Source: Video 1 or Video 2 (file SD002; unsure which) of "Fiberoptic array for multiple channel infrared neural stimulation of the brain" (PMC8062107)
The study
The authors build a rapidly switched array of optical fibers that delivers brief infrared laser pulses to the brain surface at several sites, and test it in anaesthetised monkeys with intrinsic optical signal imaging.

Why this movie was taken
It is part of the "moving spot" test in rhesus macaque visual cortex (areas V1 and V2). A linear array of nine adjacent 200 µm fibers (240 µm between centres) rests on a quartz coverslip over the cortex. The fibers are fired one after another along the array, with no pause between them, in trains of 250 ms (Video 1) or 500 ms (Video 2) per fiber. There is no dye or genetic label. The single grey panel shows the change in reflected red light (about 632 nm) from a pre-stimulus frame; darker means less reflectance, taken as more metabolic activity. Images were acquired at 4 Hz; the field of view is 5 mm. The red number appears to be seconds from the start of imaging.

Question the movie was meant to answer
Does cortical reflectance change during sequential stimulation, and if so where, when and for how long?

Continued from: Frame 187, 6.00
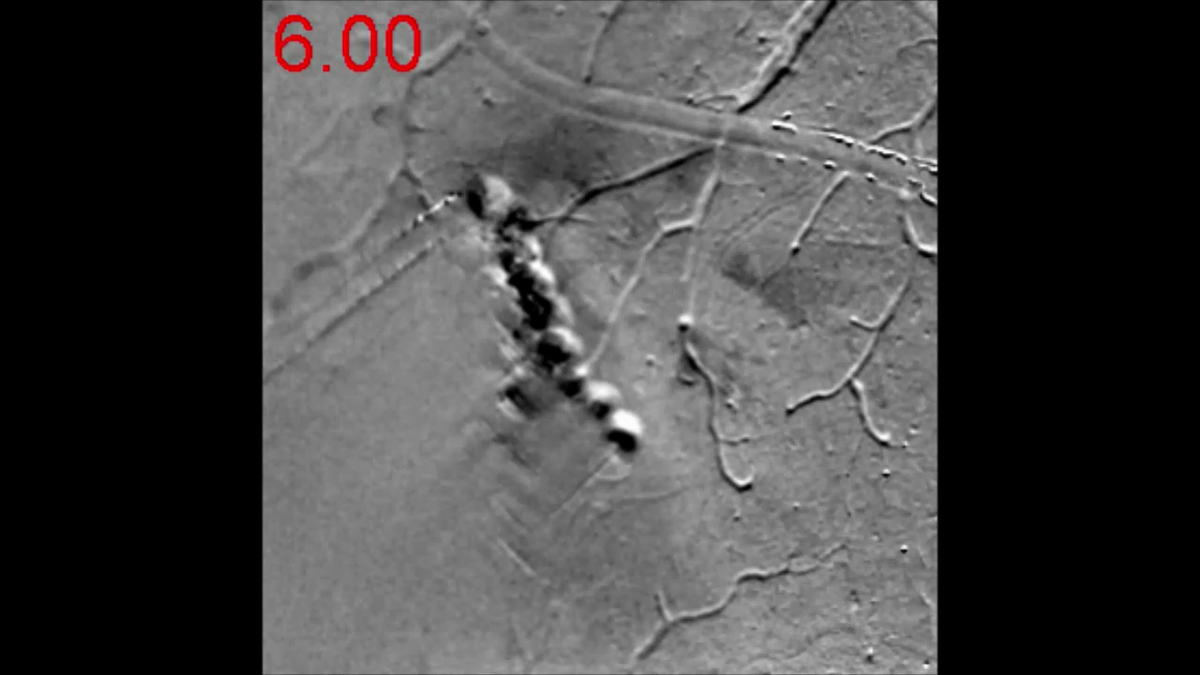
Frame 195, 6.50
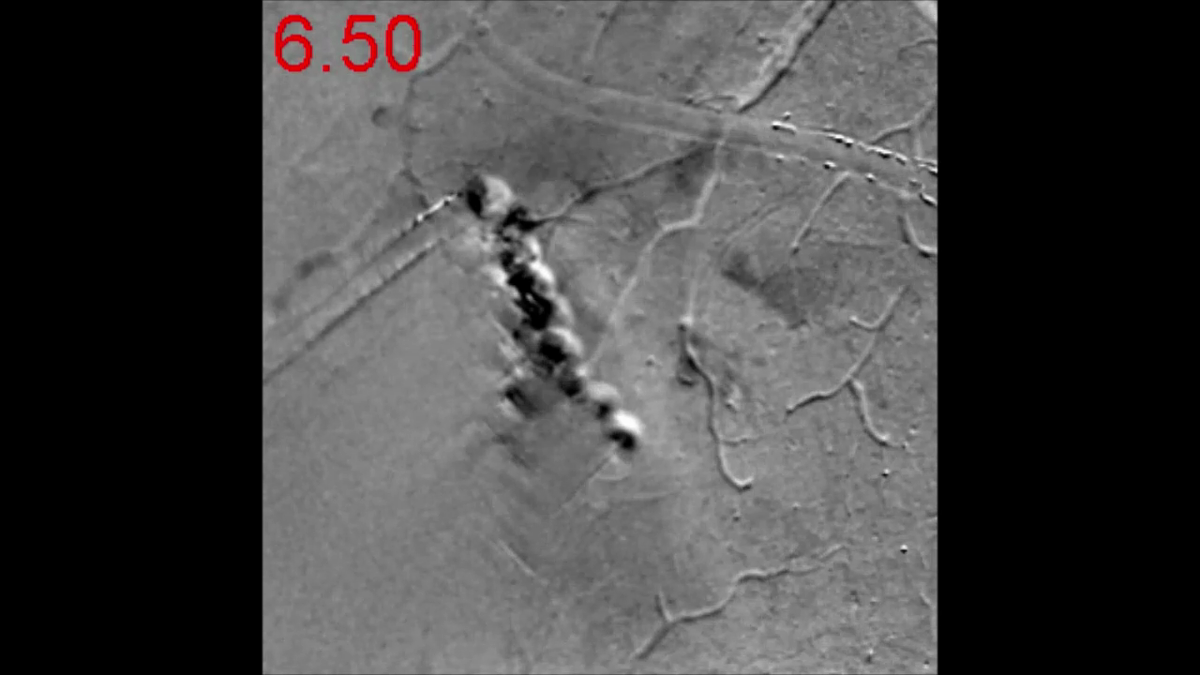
The cortex beside the array's top end is still recovering, and the upper pial branch now appears to be losing its load of deoxyhaemoglobin or extra blood. The patch pales and flattens by 6.25 and again by 6.50, leaving a diffuse halo a little under half as dark as the patch was at its deepest. The branch lightens slightly, then thins more clearly by 6.50. If it is a venule, clearing after the tissue it drains would make sense. The vessel beyond the large vessel turns mostly light in the same steps, as a shared outflow would.

Distant vessels and the large vessel's outline lose contrast as well, so the brain is moving back toward its reference position and motion explains part of this. At a similar breathing phase, near 4.0, both vessels were dark, which favours real recovery. If 500 ms trains began near clock zero, the halo outlasts the last one by about 2 s.

The forked vessel's spots change little. A small patch between the upper branch and the vessel descending from its junction stays dark and deepens slightly. At over 1 mm from the array, direct heating is unlikely, but motion or local blood volume could explain it.

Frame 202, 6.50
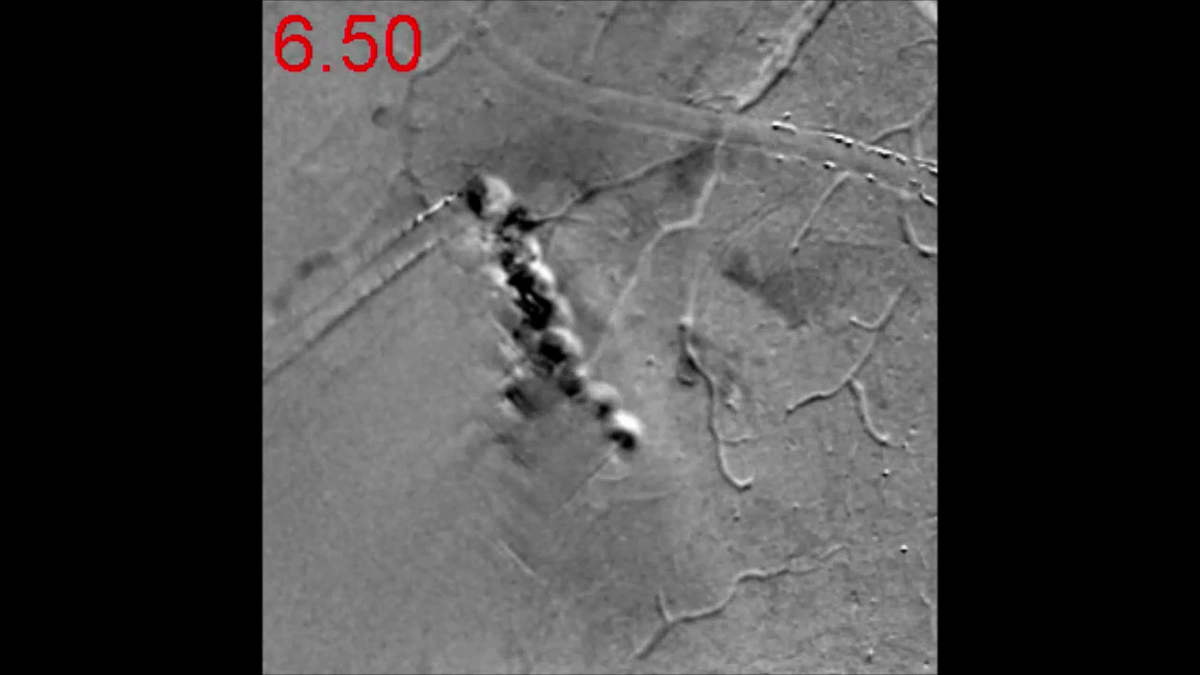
The cortex shows no new physiological change, because the clock stays at 6.50 and tissue, vessels and fibers keep the same pattern. The pause therefore cannot show whether recovery near the array's top end has finished or slowed.

The held view does contrast the two pial branches. The lower branch, which reaches the earlier-stimulated sites, is pale across most of its width, whereas the upper branch is still mainly dark, with a halo beside it. If both are venules, the earlier tissue may now be returning blood richer in oxygen than at the reference, as a delayed rise in flow would produce, while the later tissue lags behind. Comparison with similar breathing phases helps: near 1.0 the vessel that the lower branch joins was almost neutral and near 4.0 it was dark, yet now it is light, and the cortex beside the lower fibers is lighter than at the start. That makes an oxygenated overshoot plausible, though not secure, because tissue just past the array's lower end has lightened as well and the fibers have shifted.

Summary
Infrared light absorbed by water warms the superficial cortex briefly and is thought to depolarise neurons. Their ion pumping then consumes oxygen, and the resulting deoxyhaemoglobin, or added blood volume, darkens the tissue in red light. The cortex beside the lower fibers darkened modestly from 0.25 to 0.75. A dense core then formed beside the lower-middle fibers at 1.50 and was near-black from 1.75 to 2.75. It faded gradually from 3.00, while recruitment moved on to the upper-middle fibers, darkest near 4.00. From 4.25 to 5.25 a patch deepened beyond the upper pial branch, beside the array's top end, then faded from 5.75 but kept a little under half its depth at 6.50. Pial branches next to the array darkened too, the lower before the upper, probably because they drain active tissue. Breathing-like movement recurred about every 2.7 s and altered contrast throughout, and direct heating may have contributed near the tips. Late on, cortex and vessels at the earliest sites became lighter than at the start, a possible oxygenated overshoot.

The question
The movie answers much of it. Reflectance fell locally, outside the fiber chain, and the dark focus moved from the lower to the upper end, over nearly all of the 2 mm array. Peak darkness came near 0.75 beside the lowest fiber, 2.5 to 2.75 beside the fourth and 5.5 beside the ninth, about 0.6 s per fiber. The 2.00 and 5.00 frames are strongest, because vessel edges are faint, so motion is small. Most sites stayed darker than half their peak for about 2 to 2.5 s. In the companion movie of the same field the focus travels about twice as fast under nearly the same movement cycle, so this movie is very probably the 500 ms version, Video 2. Firing from near clock zero would put each peak about 0.75 to 1.5 s after its fiber starts, close to the 1 to 1.5 s reported for single-fiber infrared stimulation in cat visual cortex (PMC11297274). Stimulus timing is unmarked, the fibers hide tissue, and heat is not separated from haemoglobin. Neural activation itself is not shown.

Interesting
First, the two branches reaching the array turn dark by 3.50 while most distant vessels keep light edges. By 6.50 the lower is pale and the upper only partly cleared. They may be venules reporting successive oxygen use; I am moderately confident. Flow imaging and dual-wavelength oximetry could test this.

Second, the vessel beyond the large vessel, in line with these branches, is light at 0.00 and 2.00, strongly dark along one margin at 3.50, double dark at 5.00 and mostly light again at 6.50. In the companion movie it stays light through similar movement, so motion alone is a poor explanation. Deoxygenated blood reaching it downstream, or a calibre change, is likelier with the longer trains; my confidence is moderate. Motion-corrected diameter measurements with laser-off trials would help.

Third, dark spots at the forked vessel and a straight-bordered patch, both away from the array, outlast the early core. Both recur at the same places in the companion movie, where the patch strengthens in the low-movement phases rather than following the travelling focus. Distant blood-volume changes or laterally connected cortex are possible, but optical boundaries are likelier, especially for the patch. Repeating with reversed firing order, electrode recordings and a repositioned coverslip would separate these.

